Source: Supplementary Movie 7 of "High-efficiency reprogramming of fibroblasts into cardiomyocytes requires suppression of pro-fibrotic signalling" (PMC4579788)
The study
The authors infect mouse fibroblasts with retroviruses carrying cardiac transcription factors, with or without muscle microRNAs, add small molecules or a cytokine that act on pro-fibrotic signalling, and test how this affects conversion into cardiomyocyte-like cells.

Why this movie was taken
It is part of the functional tests of the treated cells. Mouse embryonic fibroblasts received GATA4, Hand2, Mef2C and Tbx5 plus miR-1 and miR-133 (GHMT2m) and the TGF-β receptor inhibitor A83-01, and were filmed at day 10 at about 25 °C. Cells were loaded with the calcium dye Fura-2 AM: green is fluorescence excited at 340 nm, red at 380 nm. A rise in calcium raises the 340/380 ratio, so colour shifts towards green. Single panel; the caption mentions no drug added during filming. 100 frames, about 0.47 s apart, printed clock 0 to 46.4 s. Scale bar 10 µm.

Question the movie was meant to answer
Does calcium in these cells change over time without added stimulation, and if so, in which cells and with what timing?

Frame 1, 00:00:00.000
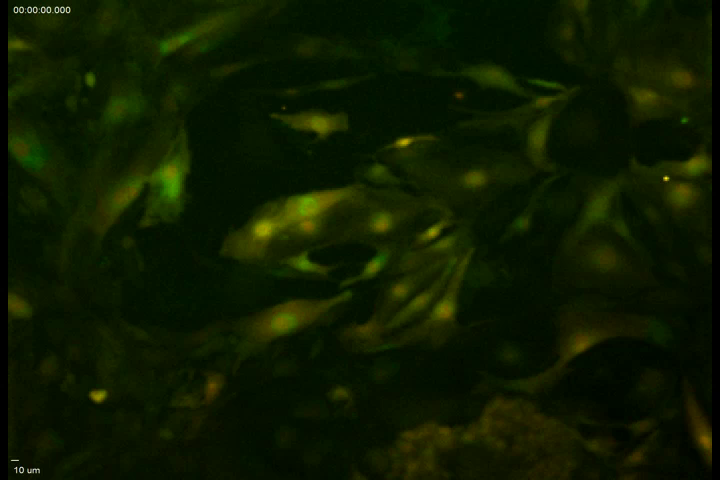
These mouse embryonic fibroblasts are ten days into forced conversion: GATA4, Hand2, Mef2C and Tbx5 with miR-1 and miR-133 push the cardiac programme, while A83-01 blocks TGF-β receptor signalling that would otherwise favour the fibroblast state. In a working cardiomyocyte, depolarisation opens L-type channels, the entering calcium triggers ryanodine receptors to empty the sarcoplasmic reticulum, and SERCA and the sodium-calcium exchanger then clear the cytosol, so calcium rises and falls with each beat. Fibroblasts can also produce calcium signals, usually slower ones driven by IP3, so timing and repetition will matter. The movie asks whether any of these cells cycle calcium unprompted, and whether neighbours do so together.

At this moment the culture is mixed: thin spindle cells, broad flat cells and a crowded central cluster, where several nuclei lie in what is either one multinucleate sheet or closely apposed cells. Most cells in the cluster show an intermediate Fura-2 balance, consistent with calcium near rest. The 340 nm signal is relatively stronger in the small cells bordering the cluster's gap and in a spread cell across the open space. Calcium may be higher there, but uneven dye loading could look the same, and one frame cannot separate a transient from a stable difference.

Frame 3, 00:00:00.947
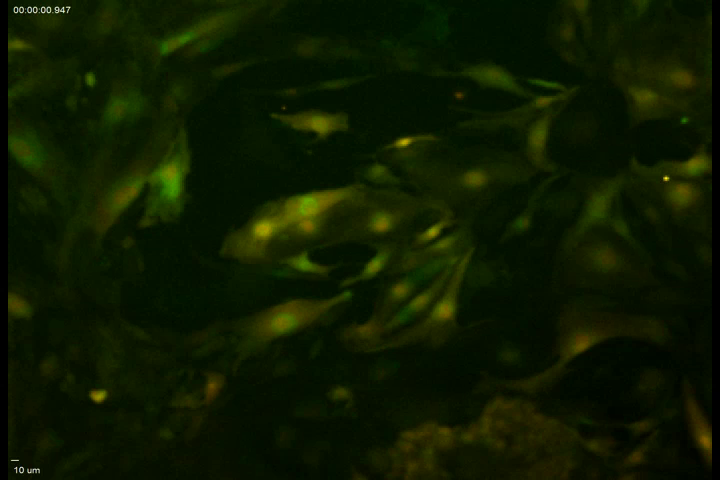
Calcium is now rising in the fan-shaped group of slender cells beside the central cluster, in two patches that seem to lie in adjacent cells. Each patch sits in a thin process away from the nucleus and appears within the last half second, while the nuclei and the other fan cells stay near their earlier balance, so the rise begins locally and not along a whole cell at once. The small cell on the fan side of the cluster's gap goes the other way, losing some of its 340 nm excess, which suggests it was caught late in a transient and is now clearing calcium. A flat cell at the far edge of the culture, beyond the spread cell, peaks at 0.5 s and is also falling. These cells are out of phase.

A rise within about half a second fits rapid release from the sarcoplasmic or endoplasmic reticulum, perhaps triggered by calcium entry, but a single rise cannot tell ryanodine receptors from IP3 receptors. Cell outlines barely move, so displacement between the two excitations is an unlikely cause. The spread cell across the open space keeps its high 340 nm signal, so its difference looks sustained, from either raised resting calcium or dye loading. The broad cluster stays quiet.

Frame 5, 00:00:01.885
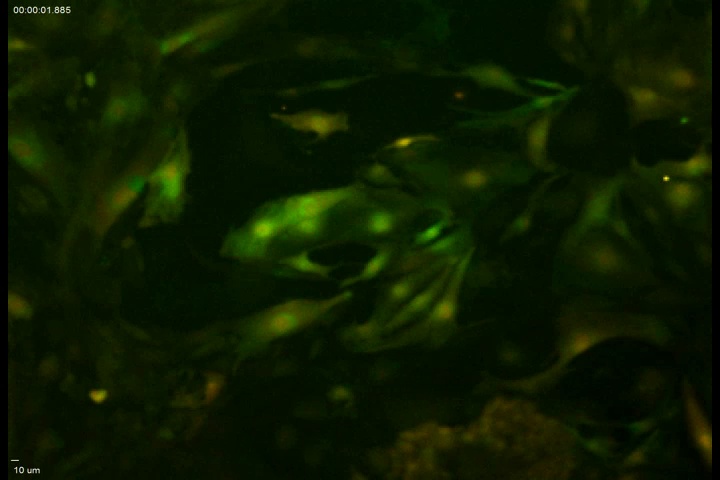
A calcium rise now sweeps the broad central cluster that was quiet a second ago. By 1.4 s it appears almost together at the free end facing the open space, along the outer edge and in the part nearest the fan, while the small cell on the near side of the gap, beneath that outer edge, is already at its peak; the middle and far nuclei follow by 1.9 s. Nuclear signal rises too, as expected if calcium passes through nuclear pores. By the scale bar, the rise covers roughly 200 µm in about half a second. Calcium waves between cultured astrocytes travel at only about 10 to 20 µm per second (PMC5640625), so electrical spread opening calcium channels, with store release, is more likely; separate, nearly simultaneous starts remain possible.

Two slender fan cells peak at 1.4 s and are fading at 1.9 s, when the bright elongated cell at the fan's apex fires, so neighbours are staggered by about half a second. The near-side gap cell flares and falls within a second. The isolated cell above the cluster stays unchanged, arguing against a field-wide illumination change.

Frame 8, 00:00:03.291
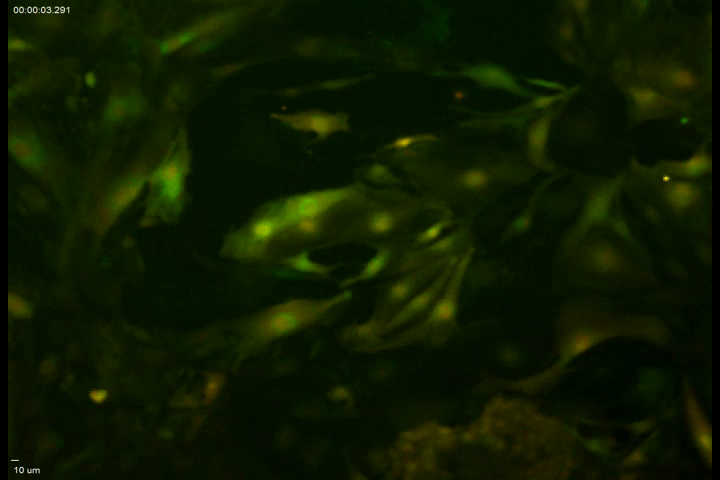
The central cluster is now clearing calcium, but unevenly. The part around the far nucleus and along the gap loses most of its 340 nm excess within half a second and is near its earlier balance by about 1 s. The band along the cluster's outer edge, including the end facing the open space, is still rising at 2.3 s while its neighbour falls, and has only partly recovered. This split favours at least two apposed cells over one freely mixing sheet. Later or longer calcium entry and release in the band explains at least part of the difference; weaker SERCA or sodium-calcium exchange there could add to it.

The small cell on the near side of the gap flares again at 2.8 s as the cluster recovers, about 1.4 s after its first flare, so it can fire repeatedly with its own timing. Across the open space, calcium rises at the tip of the cell beside the spread cell, extends down its body within half a second, then subsides. Recovery within roughly a second near 25 °C suits cardiac-type handling better than most slow fibroblast signals, but does not prove it.

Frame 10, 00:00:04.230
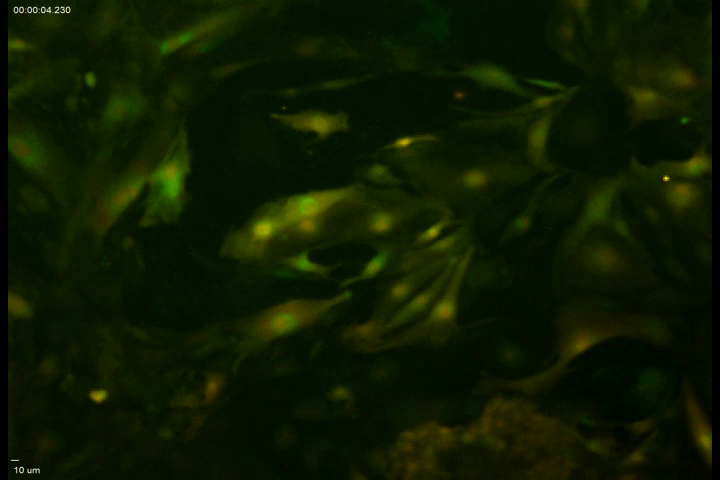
The cluster's outer-edge band is now finishing its calcium clearance, about a second behind its neighbour. Its 340 nm excess falls in both half-second steps, including at the end facing the open space, while the part around the far nucleus stays near its earlier balance. A steady decline without a new rise suits pumping by SERCA and extrusion by the sodium-calcium exchanger; having peaked later, the band would finish later even with similar pumps. Working near 25 °C and calcium binding by Fura-2 itself would both lengthen decay. The band's upper nucleus stays relatively stronger at 340 nm than the cytoplasm around it, perhaps because nuclear calcium must leave through the pores, but a stable dye difference could look the same.

The near-side gap cell is already back near its resting balance, and the fan-shaped group stays quiet. Only the fan-side gap cell shows a small new rise, at its upper end at 4.2 s. This is otherwise a pause between events; whether the cluster fires again will test its rhythmicity.

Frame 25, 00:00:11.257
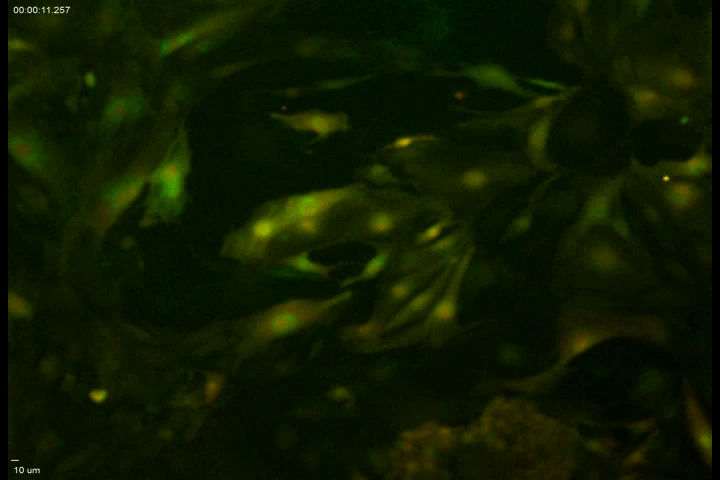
The cluster answers the rhythm question: it fires twice more, near 6.1 and 10.3 s, and its parts join by relay. At 5.2 s calcium rises in a slender fan process, and at 5.6 s at that cell's nucleus and around the cluster's far nucleus. At 6.1 s it fills the middle nucleus, the outer-edge band and the near-side gap cell; a rounded fan cell fires at 6.6 s and the flat cell beyond the cluster at 7.5 s. The spindle cell below the gap is first in the second round, at 9.4 s and most clearly at its nucleus. The far nucleus, the gap cell, a slender fan cell and the fan apex follow at about 9.8 s, and the middle nucleus and the band's free end at 10.3 s. Half-second steps between neighbours fit coupling through gap junctions with varying entry points, though a shared paracrine signal could also align them.

The band stays high for about two seconds after the first rise but loses more than half its excess in half a second after the second. Its slow first recovery therefore probably reflects prolonged entry or release more than weak pumping. By 11.3 s the cells are back near their 4.2 s balance, with no obvious calcium overload. Spontaneous cycling fits immature cardiac-like cells, though ryanodine and IP3 receptor release remain unseparated.

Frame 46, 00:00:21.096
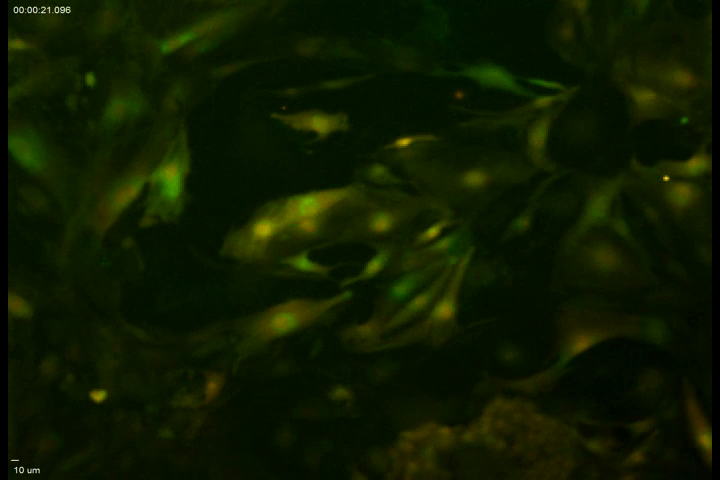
The cluster keeps its rhythm, firing near 13.6 and 17.8 s, each time about half a second after cells at the apex of the fan. In both rounds the outer-edge band, its free end, the middle nucleus and the far-nucleus part rise within the same half second as a slender fan cell; the flat cell beyond the cluster follows only the second time, at 18.3 s. The apex has now accompanied every cluster event, so these cells look coupled and not coincident. Gap junctions passing depolarisation could do this, as could a shared paracrine signal. Both transients are short, with the band mostly cleared after about a second.

Coupling is not complete. The near-side gap cell joins at 13.6 s, misses 17.8 s and flares alone at about 19.2 s. Calcium then rises in a slender fan process at 20.6 s, and at its nucleus and the fan apex at 21.1 s, while the cluster is still quiet. That slender cell also fired at 17.8 s, so its stores have probably refilled enough for release in 3.3 s. A thin process beneath the gap cell, high until about 14 s, has declined over several seconds, a slower signal than these transients. Cluster resting balances match those at 11.3 s, so cycling continues without visible calcium build-up.

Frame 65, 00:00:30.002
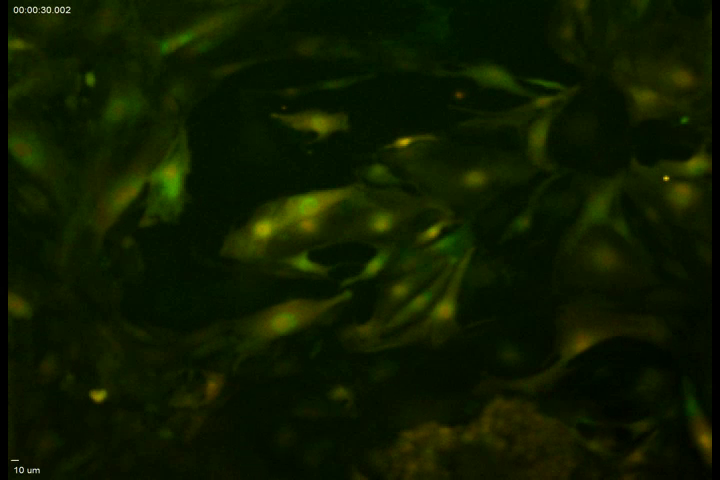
The cluster fires twice more, and the first transient is unusually long. At 21.6 s, half a second after the fan apex, calcium rises in the outer-edge band and around the far nucleus, and the middle nucleus follows by 22.0 s. The band's free end dips, then rises to a second peak at 22.5 s, as the rounded fan cell fires; at 23.0 s the elongated cell at the fan apex and a crescent-shaped cell farther off fire too. The band stays raised for over two seconds. A second release, perhaps triggered by returning excitation from these late cells, fits the double peak better than slow pumping, though prolonged depolarisation is possible. The far nucleus fires alone at 24.4 s.

The next event is relayed over about a second. Slender fan cells and a local patch beside the middle nucleus rise first, at 26.3 s; the middle nucleus, band and near-side gap cell follow at 26.7 s, then the far nucleus, the flat cell beyond it and the peak at the band's free end at 27.2 s. The middle nucleus leads the far one here, the reverse of 21.6 s, so no fixed pacemaker is evident. At 30.0 s the fan apex rises again while the cluster is at rest, its balance like that at 21.1 s, so cycling remains sustained.

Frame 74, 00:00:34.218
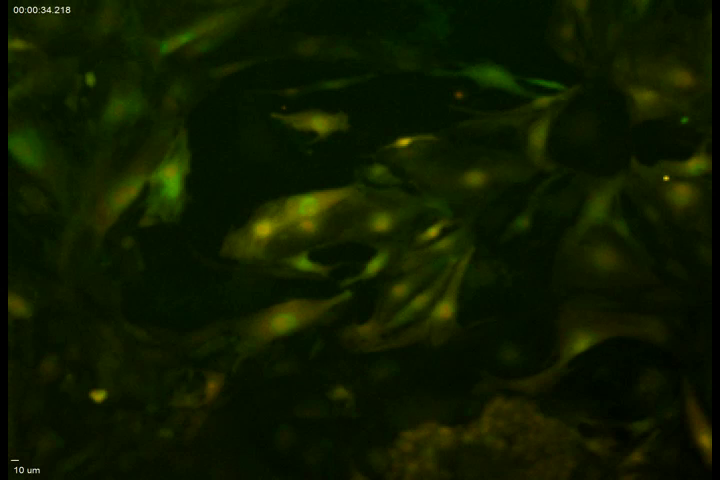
The cluster follows the fan apex again, but only in part. Calcium rises at 30.5 s in the outer-edge band, its free end, the middle nucleus and a slender fan cell, half a second after the apex; the near-side gap cell beneath the band rises weakly by 30.9 s, while the far nucleus stays near rest. At 33.3 s the far nucleus fires instead, and within half a second the rise has reached the far end of its cell as the fan-side gap cell and a slender fan process join in; the band rests. This spread inside the cell looks like a local release moving outward as a wave.

The band thus fires about 4 s after its last rise and the far-nucleus part about 6 s after its own, so the two can be triggered separately, with gap-junction coupling that sometimes fails between them. The band's transient is short, losing more than a third to half of its excess within half a second, so its clearance need not be slow.

Distant cells also fire: the elongated cell above the open space stays raised from about 32.8 s, a slower signal that could be IP3-driven. Cluster resting balances remain unchanged.

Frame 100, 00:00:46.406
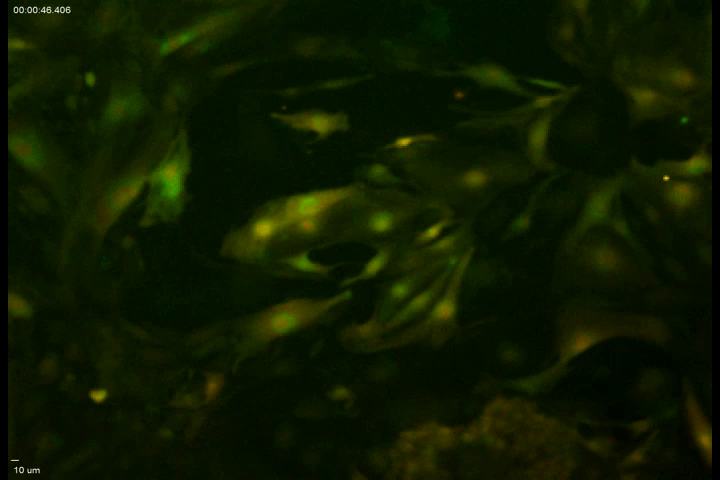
The cluster fires three more times, with the fan taking part each time. At 34.7 s calcium rises in a slender fan process and at the fan apex; at 35.2 s it fills both parts of the cluster, the near-side gap cell and more fan cells, and by 35.6 to 36.1 s the rounded fan cell, the flat cell and more distant cells have fired. The band stays high for about two seconds. At 38.9 s, after the apex again, the band, gap cell and the far end of the cluster rise in a briefer event. The far nucleus barely responds, having fired with a slender fan process 1.4 s before, so it may be refractory.

The third event travels stepwise: slender fan process at 41.2 s, its nucleus at 41.7 s, the cluster's far nucleus at 42.2 s, the band, near-side gap cell, apex and spindle cell at 42.7 s, and the middle nucleus at 43.1 s. In the spindle cell the rise is clearest around the nucleus before it fills the body, perhaps showing perinuclear store release. By 45.0 s these cells have largely cleared their calcium. A fan process at 45.5 s is followed at 45.9 s by its nucleus and the cluster's far nucleus, while the band stays quiet.

The elongated cell's slow signal has subsided. Over 46 s, a subset of cells cycles calcium repeatedly, coordinated with half-second delays but often incompletely. That suits partial cardiac conversion, but calcium alone does not establish beating or cardiomyocyte identity.

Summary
Ten days into forced cardiac conversion, a subset of these cells raises and clears calcium repeatedly without added stimulation. Calcium probably enters or is released from stores, then is removed by pumps and exchangers. The central cluster fires eleven times, near 1.9, 6.1, 10.3, 13.6, 17.8, 22, 26.7, 30.5, 35.2, 39 and 43 s, on average 4.1 s apart (range 3.3 to 5.2 s). The fan apex fires with every one, and about half a second earlier in seven. Slender fan cells often rise first, in a process and then at the nucleus, so activity seems to be relayed between neighbours; the route varies. The far-nucleus part joins most events, misses 30.5 s, barely responds at its nucleus near 39 s, and fires without the band at 24.4, 33.3, 37.5 and 45.9 s. The small gap cell beneath the band joins most events but has its own flares at 2.8 and 19.2 s. Balances return between transients, so there is no visible calcium build-up. The isolated cell and the spread cell stay nearly steady throughout.

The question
The movie answers most of this. Calcium changes without added stimulation: the cluster's 340/380 balance is high at 1.9 s, near rest at 0, 11.3 and 30.0 s, and cycles eleven times. The active cells include the band, far-nucleus part, gap cells, fan cells, spindle cell, flat cell and several cells beyond. Cluster and fan are coordinated with delays of about half a second, but not every cell joins every event. Half-second sampling gives the order only when cells differ by a frame, so speed and the first cell to fire are often unresolved. No untreated control appears here, so the movie cannot credit A83-01. Nor does it establish the release channel or cardiomyocyte identity. The cluster and fan show no clear movement beyond that of the quiet isolated cell, so contraction is not shown either.

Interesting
First, the band's transients vary from about one to nearly three seconds. The longest, near 2, 6, 22 and 35 s, come when more cells are recruited; the rounded fan cell fires only three times, at 6.6, 22.5 and 35.6 s, during three of them. At 22.5 s the band's free end peaks twice. Returning excitation or a second release could prolong these events; a common stronger trigger is the alternative. I am fairly sure of the association, not its cause. Faster calcium imaging with voltage recording, then gap-junction and ryanodine or IP3 receptor block, would test it.

Second, a thin cell or process across the open space, above the isolated cell, also fires eleven times, at a mean interval of about 4.3 s, and stays within about a second of the cluster throughout. It could be linked through cells outside the cluster or by a diffusible signal, or simply share a similar intrinsic rate. Confidence in any link is low, because two similar rhythms can match by chance. Longer recording and cutting the bridging cells would test it.

Third, the spindle cell's nuclear region fires strongly only at 9.4 and 42.7 s, and calcium rises there before filling the body. Perinuclear release is possible, though cell thickness or dye compartmentalisation could mimic it. Confidence is low; confocal imaging with nuclear and cytosolic calcium sensors would help.

